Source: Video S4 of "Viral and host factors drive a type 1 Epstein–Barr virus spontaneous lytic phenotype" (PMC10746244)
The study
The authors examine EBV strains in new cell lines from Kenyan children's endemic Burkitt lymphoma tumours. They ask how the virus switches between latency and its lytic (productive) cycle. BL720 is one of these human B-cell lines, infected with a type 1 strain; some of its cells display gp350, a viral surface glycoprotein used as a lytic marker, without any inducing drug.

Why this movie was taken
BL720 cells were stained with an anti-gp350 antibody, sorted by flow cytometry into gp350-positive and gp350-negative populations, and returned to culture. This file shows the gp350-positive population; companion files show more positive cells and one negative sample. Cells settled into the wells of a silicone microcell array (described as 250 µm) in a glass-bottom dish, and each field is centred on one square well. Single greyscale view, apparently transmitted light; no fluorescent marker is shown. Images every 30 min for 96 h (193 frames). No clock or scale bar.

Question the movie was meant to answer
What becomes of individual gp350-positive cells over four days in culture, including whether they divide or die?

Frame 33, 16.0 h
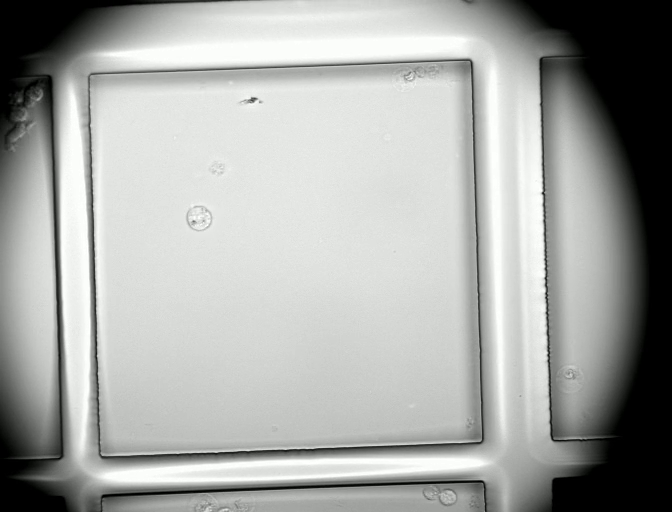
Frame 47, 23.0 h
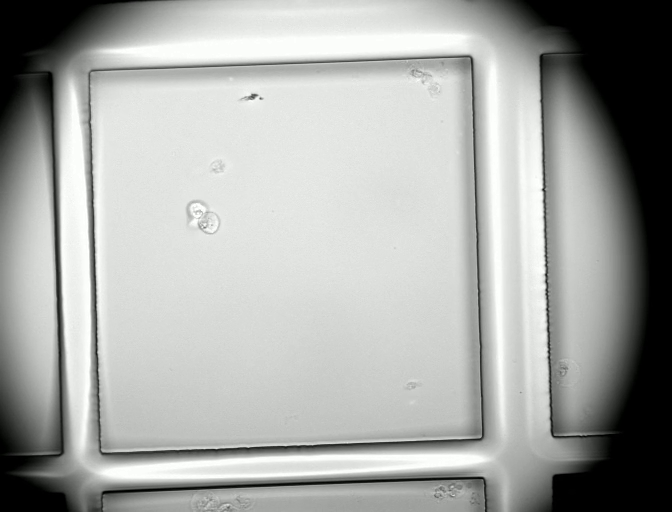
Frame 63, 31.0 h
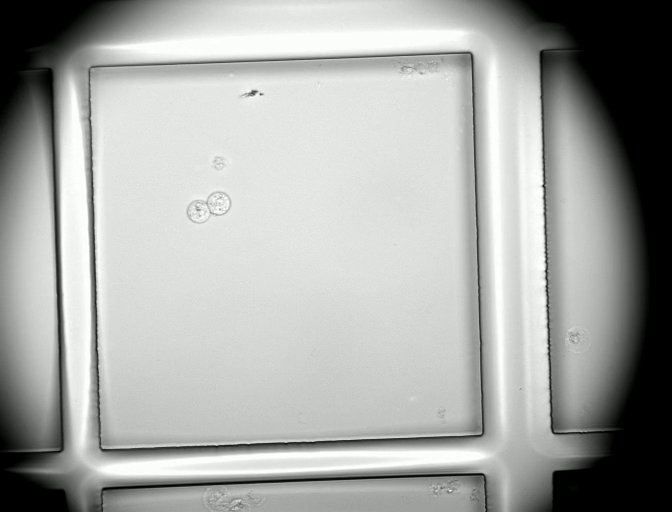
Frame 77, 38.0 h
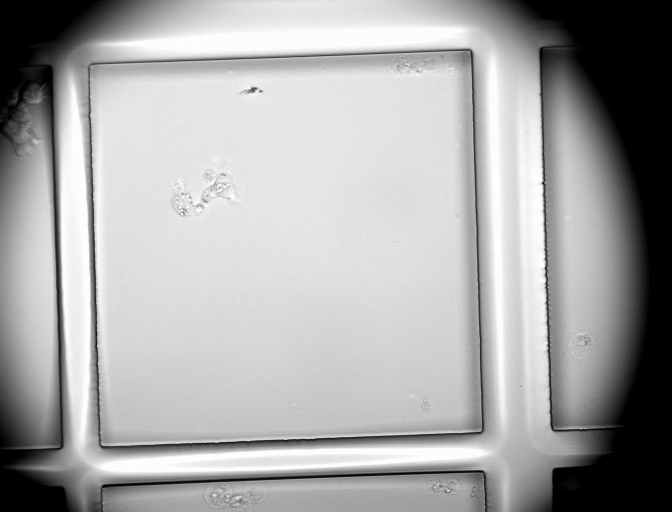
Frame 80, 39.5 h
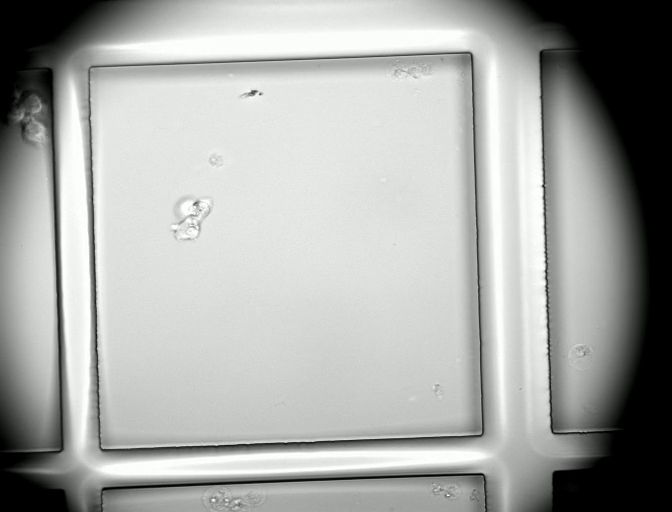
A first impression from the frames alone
A cell sorted as gp350-positive very probably completes mitosis. The founder is a smooth sphere of about 18-19 µm at 21.5-22 h. By 22.5 h it is replaced by two touching bodies of about 15 µm, as expected from equal partition of its volume. Both later protrude independently for about a day, so they are unlikely to be fragments of a dying cell. Full lytic replication usually blocks host division, so this cell may have been abortive, not yet committed, or carrying gp350 or virions bound from outside. The frames do not show gp350 or lytic stage, so a sorting contaminant is also possible.

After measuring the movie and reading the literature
Virus-marker-positive lymphoma cell divides, as already published
One lymphoma cell from a population sorted for a late Epstein–Barr virus surface protein split into two motile daughters at about 22 hours; the paper already prints this very cell as its example of division.

No chromatin or gp350 signal was recorded, so neither the mitotic figure nor the lytic state of this cell can be tested. The division itself is real. One of the 5-6 bodies in the well at the start, a motile cell, enlarged and rounded into a sharp sphere of 27.5 px (about 17.6 µm) at 22.0 h. Thirty minutes later two touching bodies lay in its place. Fits gave 20.5 and 17 px at once (65% of the sphere's volume, but the second body was not round), 21 px for that body a frame later (86% combined), and 22.5 and 23 px at 31 h (113%). No other intact cell was near enough to have arrived, and both bodies crawled for more than a day. Deaths in the same well look different: cells swell, fade or break up into remnants. The founder had also rounded once before without dividing, and the plate and furrow fall between frames.

Among the four other gp350-positive files, one shows a resolved single-cell division (S2, 31.0-31.5 h), making 2 of 5 with this one. Groups enlarge in S3 and S5, but I could not resolve individual divisions. The gp350-negative file gave no clean division either, so these movies alone do not compare the populations.

It is not new. The authors state that gp350-positive cells divide as often as negative ones, plot it by well, and print this very cell in Fig. 4B. The panels match frames 45, 51 and 63; the one labelled 25.5 h matches 25.0 h. They add dye dilution with labelling of originally positive cells, and argue against bound virions from gB/gp110 (I read the legend of Fig. S2, not its image). Contamination stays possible for one unlabelled cell, and Fig. 4A shows roughly a fifth of sorted positives already negative after a day. Whether this cell was abortive or uncommitted is untested. Induced lytic cells elsewhere shift toward arrest, which explains the first reader's surprise.

One leftover: both daughters grew to about 19 µm, were not seen to divide again, and died, from about 63 h and by about 80 h. By its legend, Fig. 4B would score this well as 'division'. That is one pedigree, and growing groups in S2 and S5 argue against a rule. Pedigrees from all positive wells with a live lytic reporter would settle it.

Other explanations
1) A second cell arrived: <2%; no candidate in whole-well frames 44-47, and the sphere itself became smaller. 2) Fragmentation of a dying cell: <1%; both bodies crawl for a day and grow to 19 µm, unlike deaths in the same well. 3) Two stacked cells separating: about 1%; one sharp rim in frames 44-45. 4) Sorting contaminant, i.e. gp350-negative founder: about 15%, not excludable for one unlabelled cell. 5) gp350 or virions bound from outside: about 5%; the paper argues against it from gB/gp110 (legend of Fig. S2 and text), for populations and not for this cell. Items 4 and 5 concern identity, not whether it divided.

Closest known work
PMC10746244 (source, opened): same cell, same conclusion. Nothing is left as new in the finding itself; only the later death of the two daughters is absent from the passages I read. PMC11563402 (passages opened): induced P3HR1-ZHT cells, gp350 as a late marker, fewer S-phase cells after induction, abortive and full trajectories; in those passages no tracking of divisions of sorted gp350+ cells. PMC13029708 and preprint PMC12632546 (search openings only, not opened): abortive and refractory states. PMC5923353 (search opening only): review of the abortive lytic cycle.

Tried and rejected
Whole-well segmentation: background formed one large object; kept only beside inspection by eye. Frame-46 right-body fit (17 px, total volume 65%): reported, but not relied on because the body was not round. S6 as a 'should be absent' control: rejected, latent cells divide too. Search for a metaphase plate in frames 44-45: none visible. Resolved divisions in S1, S3, S5, S6: not obtained, cells too clustered. Keyword search of the source for purity, contamination and survival: failed its own check, since it missed a phrase known from a check ('gp350(+) cells can divide'), so its silence is not evidence.

